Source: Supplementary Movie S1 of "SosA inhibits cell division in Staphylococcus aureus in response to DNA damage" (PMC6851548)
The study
The authors study sosA, a gene that lies next to lexA and is controlled by the LexA repressor and the SOS (DNA damage) response. They delete or overexpress it in this spherical bacterium and examine growth, survival and cell shape.

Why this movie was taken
It compares wild-type and sosA-deleted cells growing under the DNA-damaging drug mitomycin C (MMC). Left panel, "JE2 MMC": wild-type strain JE2. Right panel, "JE2 SosA MMC": by the movie title this should be the sosA deletion mutant of JE2, not an overexpressing strain. Phase contrast, no fluorescent marker; cells look dark. Cells sit on TSB-acrylamide pads pre-soaked in medium with 0.04 µg/ml MMC, at 37°C, 100x oil objective. One image every 4 min; the printed clock (hours:minutes) runs from 00:00 to 05:56. The scale bar has no printed length; it is 2 µm in the matching figure and probably the same here.

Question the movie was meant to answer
How do cell size, cell shape and cell number change over time under MMC, and does this differ between cells with and without sosA?

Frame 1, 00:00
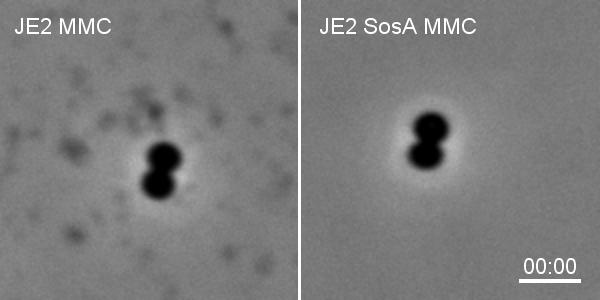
Staphylococcus aureus is a sphere that multiplies by building a cross-wall through its middle: FtsZ assembles a ring, the division machinery synthesises a septum, and autolysins help split it into two daughters. Successive septa form in perpendicular planes, so siblings that stay attached build grape-like clusters. Mitomycin C crosslinks DNA and blocks replication. As known from other work, RecA then gathers on single-stranded DNA and triggers LexA self-cleavage, releasing the SOS genes, including sosA. In other bacteria, SOS-induced proteins such as SulA in E. coli and YneA in Bacillus subtilis delay division so that a septum does not close over damaged chromosomes. SosA may play a similar role; if so, wild-type cells should keep growing while dividing less, and the deletion mutant should keep dividing.

At the start, each strain is represented by one pair of joined, nearly round cells, probably sisters from a recent division, or a cell late in division, since a deep constriction marks the junction. The cells are about 1 µm across if the bar is 2 µm, ordinary for this species, and the strains look alike. Neither shows swelling or lysis, so any drug damage has not yet altered their shape. Phase contrast cannot reveal internal septa or SOS induction.

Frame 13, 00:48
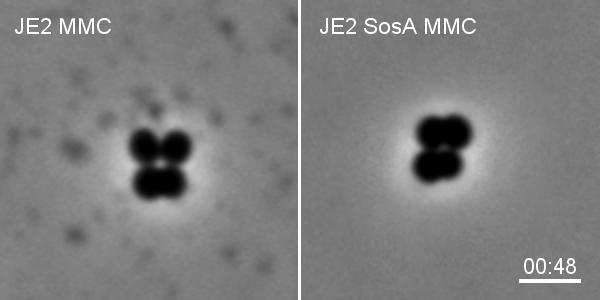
Both strains are still growing and completing a division cycle in mitomycin C, so any SOS brake on division has not yet taken hold. Each starting lobe widens and then splits on its own, which shows that the lobes were already two sister cells. The new division planes lie roughly perpendicular to the old junction, as expected for this species, turning each pair into a group of four.

In wild type, one sister widens until 00:24 and is clearly split by 00:32. Its daughters then round up and move apart, while the slower sister is only notched by 00:48. Such an abrupt change fits known S. aureus separation, in which a finished septum cracks open mechanically. In the mutant, both sisters elongate more steadily and become clearly notched between 00:40 and 00:48.

The wild type's slight lead is probably cell-cycle timing, given one pair per strain. These septa may have been committed before enough damage, or enough SosA, accumulated. The daughters are about normal size, and no cell lyses.

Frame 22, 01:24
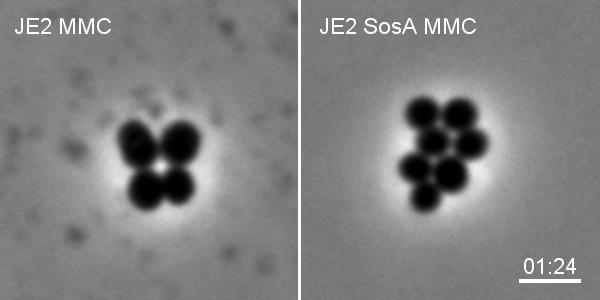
The two strains now part ways: the mutant cells complete another division, while the wild-type cells mainly enlarge. In the mutant, the four cells grow until 01:12, then three of them split almost together by 01:20, again roughly perpendicular to the previous plane, giving seven cells. Their daughters round up at about 1 µm, and the fourth cell stays whole but enlarged. This round comes only about 30 minutes after the last, so mitomycin C has not yet stopped the mutant's cycle.

In wild type, the slower sister finishes splitting early, but the count stays at four. The older daughters, clearly separate since 00:32, lengthen to roughly 1.5 µm by 01:24 without splitting. Growth without separation fits a SosA-dependent block late in division, and wild type has lost its earlier lead. However, one microcolony per strain cannot exclude chance timing, and phase contrast cannot show whether wild-type septa are missing, unfinished, or closed but unsplit.

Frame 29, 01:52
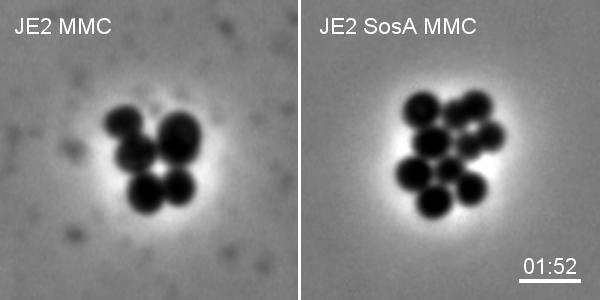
Wild-type division is slowed rather than stopped. One of the two elongated older daughters pops into two between 01:24 and 01:28, giving five cells, so my earlier hint of a block does not hold for that cell; it probably already carried a septum. The abrupt split again fits mechanical opening of a finished cross-wall. Its sister does not split and swells to about 1.3 by 1.7 µm, so wall growth continues while division or separation fails. The lower pair changes little.

The mutant keeps dividing. Its lagging cell splits between 01:36 and 01:44, and two others split together between 01:48 and 01:52, about 30 minutes after the previous round, bringing seven cells to ten. Some inner daughters look smaller and paler than their siblings, perhaps because of unequal division, but a tilt out of focus could look the same. The remaining mutant cells enlarge modestly. The contrast is consistent with SosA restraining division, though this is still one lineage per strain, and neither shows lysis.

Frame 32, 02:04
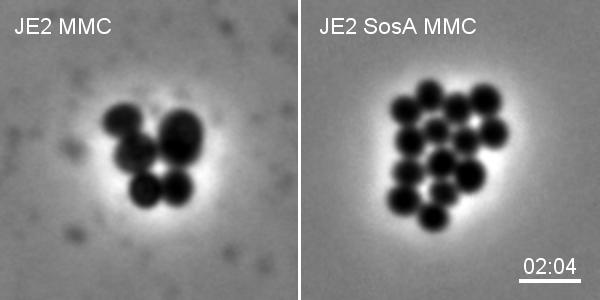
The mutant cells finish another round of division, while wild-type growth is now confined mainly to one cell. In the mutant, one cell splits by 01:56 and three more by 02:00, raising ten cells to fourteen; by 02:04 the daughters have rounded up at about 1 µm. By count, all six cells born around 01:20 have now divided after 32 to 40 minutes, and the two undivided cells are the later-born daughters of the lagging cell. Any DNA damage is therefore not holding back septum completion or splitting here.

In wild type, the largest cell reaches roughly 1.3 by 1.75 µm without splitting. It still makes wall, as expected if SosA restrains division but not growth. Its neighbours barely enlarge, however, and one lower cell has not grown since about 00:56, so some wild-type cells are failing to grow as well as to divide. The other lower cell abruptly loses about a third of its visible volume between 02:00 and 02:04 and turns slightly paler inside. A split along the viewing axis, hiding a daughter, would do this in one step, though partial loss of contents or a focus shift is possible, so five is only the visible count.

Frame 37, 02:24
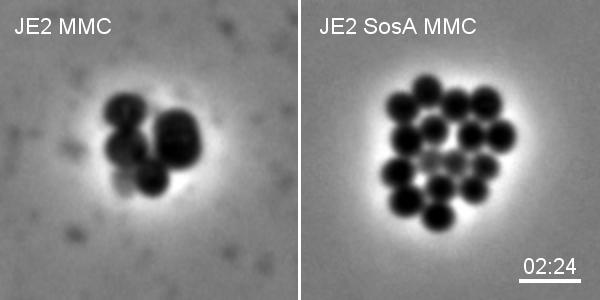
The mutant finishes its third complete round of division in mitomycin C, while wild type probably loses a cell. In the mutant, the two cells that had not yet divided split at 02:16 and 02:24, bringing the count to sixteen. They are the lagging cell's daughters, dividing 32 to 40 minutes after birth. The last pair looks small and unusually pale, which could mean a tilted, out-of-focus division in the crowded centre or damaged daughters with less content.

In wild type, the lower cell that narrowed at 02:04 fades from 02:16, leaving a grey ghost by 02:24. Losing phase density over about 8 minutes suggests cytoplasm leaking out, perhaps through wall damage or induced prophage. The group is also tilting, since the other lower cell pales at 02:24 too, so part of the fading may be defocus. From 02:12 a compact dark patch sits where the nearest upper cell overlaps the space beside the fading one. Stacked cells add their phase density, so the patch may be a hidden daughter, perhaps the fading cell's sister from a split at 02:04. The largest cell, about 1.4 by 1.8 µm, still has not split.

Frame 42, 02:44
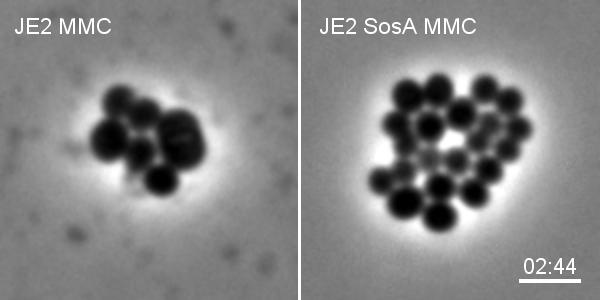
Wild type reaches six intact cells, so the drug has slowed these cells without fully arresting them. The uppermost swollen cell splits into two by 02:32. At 02:28 a further cell appears beside the other swollen cell, at the place of the earlier dark patch. That swollen cell keeps about the volume it had before (0.9 µm³), whereas S. aureus volume is known to be conserved when a cell splits [PMC4557339]. The new cell therefore more likely slid out from beneath it, probably as a hidden daughter of the lower cell that narrowed at 02:04, than arose from an off-centre split. The largest cell remains whole at about 1.4 by 1.9 µm, but a faint line across its middle could mark an unopened septum, hinting at delayed separation. The ghost fades to a faint remnant, supporting lysis, though drift out of focus is not excluded.

The mutant keeps dividing, but its cycle lengthens: one cell splits by 02:36 and four more together between 02:40 and 02:44, taking sixteen cells to twenty-one, roughly 40 to 50 minutes after birth instead of 32 to 40. Most daughters are slightly under 1 µm, so division is keeping pace with, or slightly outrunning, growth. The palest inner cell barely grows and stays intact, so it could be damaged or merely out of focus.

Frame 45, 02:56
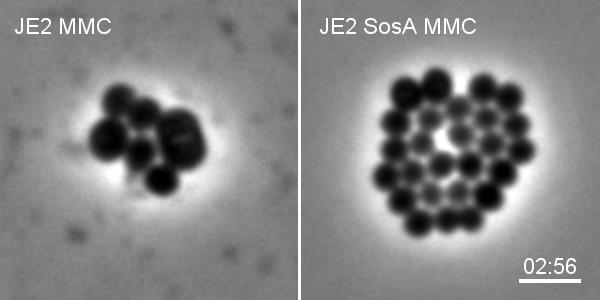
The mutant keeps septating and splitting, while the wild type completes no division in these 12 minutes. In the mutant, one inner cell splits by 02:48, another inner cell and a large outer one by 02:52, and two lower neighbours by 02:56, raising twenty-one cells to twenty-six. The splits are now less synchronous, as cycle timing drifts between lineages. Two enlarged upper cells remain whole, probably the next to divide.

A dark inner mother yields two pale daughters in a single 4-minute step, and the palest inner cell noted earlier darkens again. This favours smaller, thinner newborns or a focus change over the damage I considered, since phase contrast darkens with thickness. No mutant cell visibly lyses.

The wild type stays at six intact cells with little visible growth. Its giant cell keeps a short, faint line across the middle, consistent with an unfinished or unopened septum, so its delay may lie in late septation or separation, though phase contrast cannot tell which.

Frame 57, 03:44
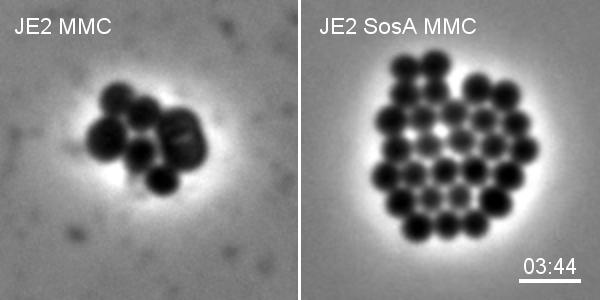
The mutant now slows sharply, so losing SosA does not let cells grow and divide indefinitely in mitomycin C. Only the two enlarged upper cells split, one by 03:08 and the other by 03:28, taking twenty-six cells to twenty-eight, roughly 70 to 90 minutes after their birth. The daughters born between 02:40 and 02:56 have passed the earlier 30 to 40 minute cycle without visibly splitting. Most barely enlarge, so growth has slowed too, unlike a pure division block. DNA damage disrupting replication and gene expression could contribute. However, in the companion movies vector-control colonies without mitomycin C also slow after about three to four hours, so nutrient, oxygen or other pad conditions could account for much of it.

The wild type, whose growth had already slowed about an hour earlier, stays at six intact cells. Its outer left cell and its giant widen only slightly. The giant keeps the faint midline, suggesting a stalled septum or failed separation. A similar faint line in the second mutant cell before it splits supports the septum reading, though phase contrast cannot confirm it. No further lysis is visible.

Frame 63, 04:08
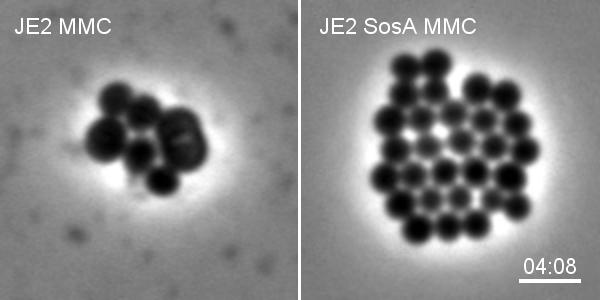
The mutant's slowdown deepens but is not yet a full arrest. One enlarged cell at the colony's lower edge splits within a single 4-minute step by 03:48, raising twenty-eight cells to twenty-nine. Its daughters start as a joined pair and round up over the next 20 minutes. The abrupt opening suggests a septum completed earlier and then cracked mechanically, so this division need not mean a new cycle was started. The inner daughter looks paler, probably because it is thinner or tilted. The neighbour above swells slightly, while most other cells barely change, so growth, and not only division, remains limited.

The wild type stays at six intact cells with almost no growth. Its giant cell keeps the faint midline but does not open, consistent with a stalled or unseparated septum. Since both strains are now nearly static, their difference in number mainly reflects the earlier hours, when the mutant kept dividing. Drug damage or pad conditions could still explain the shared slowdown.

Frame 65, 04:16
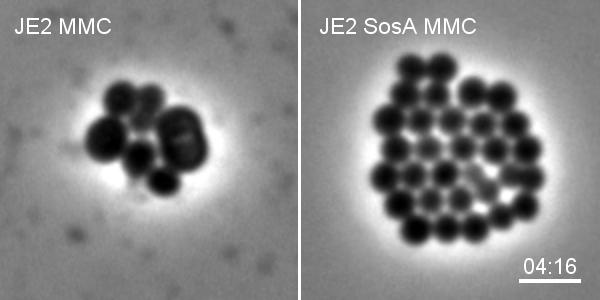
Both strains still complete occasional late divisions, so their shared slowdown is not a full arrest. In the mutant, a dark inner cell gives way by 04:12 to a thin, pale, two-lobed pair, and its swollen neighbour at the colony edge splits by 04:16, raising twenty-nine cells to thirty-one. Each changes within one 4-minute step, again fitting mechanical opening of finished septa, and the new daughters push neighbouring cells apart. The inner pair is strikingly pale, especially one lobe. Thin or tilted newborns are likely, since earlier pale daughters darkened again, but leakage of contents cannot be excluded.

In wild type, one upper cell also splits by 04:12 into a joined pair with a paler lower lobe, probably giving seven cells, roughly 100 minutes after the last round there. Calling this strain nearly static therefore overstated its arrest: septation or separation was delayed, even with SosA present. The giant cell keeps its midline and stays unopened.

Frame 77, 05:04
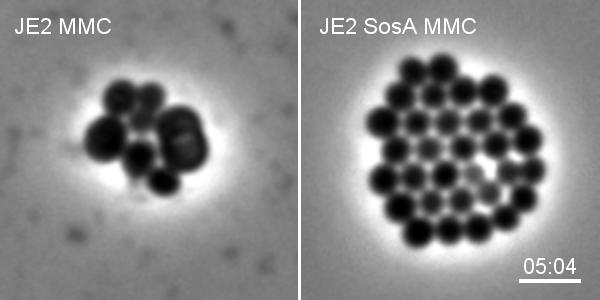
Neither strain visibly divides for 48 minutes, so the late divisions have run out, at least for now: the mutant stays at thirty-one cells and the wild type at seven. Most cells barely change in size, so wall growth has nearly stopped along with division. The near-standstill in both strains argues that SosA is not its main cause. Vector-control colonies in the companion movie also add few cells in these later hours without mitomycin C, so pad or imaging conditions probably contribute, with drug damage possibly on top.

The mutant's newest sisters finish separating. The edge pair rounds up slowly, and the thin inner pair resolves into two small spheres. One inner daughter stays very pale, unlike earlier pale newborns that darkened within about half an hour. It may have too little content or growth to thicken, or lie out of focus, but it does not fade into a ghost, which weakens the leakage idea. Cells along one side, including an upper pair, shift inward between 04:24 and 04:32 as the colony packs more closely, probably through passive mechanical settling.

The wild-type giant stays unopened and widens slightly to about 1.6 by 2.0 µm, and its pale midline begins to spread into one half. No cell visibly lyses.

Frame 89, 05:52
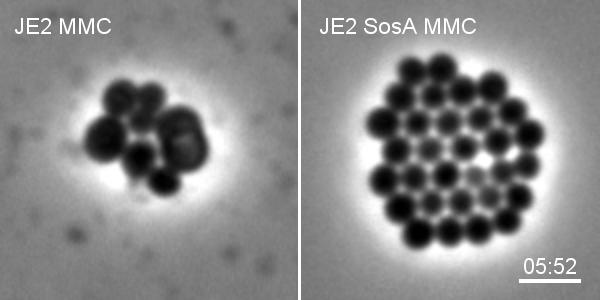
Growth and division stay at a standstill in both strains for another 48 minutes, leaving thirty-one mutant cells and seven intact wild-type cells with no visible swelling or lysis. The one event is mechanical: between 05:40 and 05:44 the two newest edge sisters of the mutant shift slightly inward and partly close the gap beside the pale pair. Since neither grows or divides, attraction or surface tension probably pulls the loose cells into tighter packing. The palest daughter barely darkens and does not fade, so it looks stable but not growing, or simply out of focus.

Each strain began with two cells. The mutant has gone through four doublings minus one cell: sixteen third-round cells formed, all but one divided once more, and none of their daughters has divided since. Wild type produced about two doublings, counting the probable lysed cell. Its cells fared unequally: the giant, about 1.6 by 2.0 µm, holds roughly five starting-cell volumes, while one small sister born before 01:00 has neither grown nor divided. The giant fits SosA delaying septation or separation while growth continues, although one microcolony per strain cannot prove it, and the shared late stop needs another cause.

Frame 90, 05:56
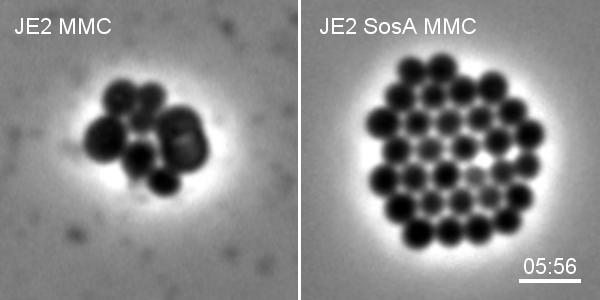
Neither strain visibly grows, divides or lyses in this last 4-minute step, so the movie ends with thirty-one mutant cells and seven intact wild-type cells at a standstill. Even the pale mutant daughter keeps its size and density, so it shows no sign of either recovering or lysing.

The wild-type giant remains one unsplit body. Its pale zone has gradually broadened from a line into one half of the cell and does not change in this step. In a companion movie, drug-free cells overexpressing the variant SosAd10 also swell and develop pale central bands, so the appearance fits a division-blocked cell. It remains weak evidence for a septum, because uneven contents or the optics of a thick cell could produce it too.

The final difference therefore lies in growth as well as in how it was partitioned: mutant cells kept growing, septating and splitting into spheres for about three hours, while wild-type cells divided late or not at all, and only some of them enlarged. That supports SosA restraining division during DNA damage, probably at a late step, but the movie cannot show the mechanism or whether the stalled cells are still viable.

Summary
*S. aureus* cells normally enlarge, build a septum across the middle and split abruptly into two spheres. Here both strains start as two joined cells and reach four by about 00:50 in mitomycin C. They then diverge. Mutant cells keep dividing, at first every 30 to 40 minutes and then mostly every 40 to 60, reaching seven by 01:24, sixteen by 02:24 and twenty-six by 02:56, at near-normal or slightly reduced size. Wild-type cells divide late and unequally: one splits by 01:28, another probably along the viewing axis at 02:04, one by 02:32 and one by 04:12. One cell probably lyses by 02:24, a giant of roughly 1.6 by 2.0 µm never splits, and a small sister neither grows nor divides after about 00:56. Wild-type growth slows from about 02:00, the mutant's from about 03:00, and after 04:16 neither divides, ending at seven and thirty-one intact cells. From other work, DNA damage induces *sosA* by relieving LexA repression, and SosA is reported to act at a late step of division without displacing FtsZ [PMC13396833]. The contrast fits that role, but the shared late stop needs another cause. Vector-control colonies in the companion movie slow at similar times without mitomycin C, so pad conditions probably contribute.

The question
The movie answers this partly. Descriptively the difference is clear: the strains match at 00:00 and have similar counts at 00:48, but differ at 01:52 (five swollen or unequal wild-type cells against ten mutant cells), 02:56 (six against twenty-six) and 05:56 (seven against thirty-one). Total cell volume is still similar at 01:52, so the early difference is in division rather than growth. Some wild-type cells enlarge and the giant becomes oblong, while mutant cells stay round and near 1 µm or slightly smaller. SosA therefore probably restrains division during DNA damage. The restraint is incomplete, since some wild-type cells divide late. One microcolony per strain, no drug-free control in this movie and no complemented mutant leave the cause unproven, and phase contrast cannot identify the blocked step.

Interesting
1. The wild-type giant stays unsplit for hours, with a pale midline that slowly broadens into one half. Drug-free cells overexpressing the variant SosAd10, in a companion movie, swell and show similar pale central bands, and one later splits. The giant could hold a stalled or unopened septum, or merely uneven contents. Confidence is low to moderate for a SosA-type block, low for a septum. Membrane and cell-wall dyes, FtsZ fusions or electron microscopy would distinguish these.

2. Wild type also makes less total cell material: rough sizes suggest its final intact volume is about half the mutant's, even with the giant, and the gap opens after about 02:00, when most wild-type cells stop growing. SosA may therefore limit growth indirectly, or damage and lysis may have hit this lineage harder. Confidence is moderate for the difference, low for the cause. Measuring volumes in many microcolonies, with and without the drug and with complementation, would test it.

3. The mutant completes four rounds almost exactly: fifteen of its sixteen third-round cells divide again, the last ones after 90 to 120 minutes, and no fourth-round daughter divides. The final three splits and the one failure all come from a single lagging lineage, which also gives the palest daughter. Unchecked division might have left that lineage with broken or missing chromosomes, though chance, thinness or defocus could explain it. Confidence is low. DNA and viability stains, plus regrowth after drug washout, would test this.

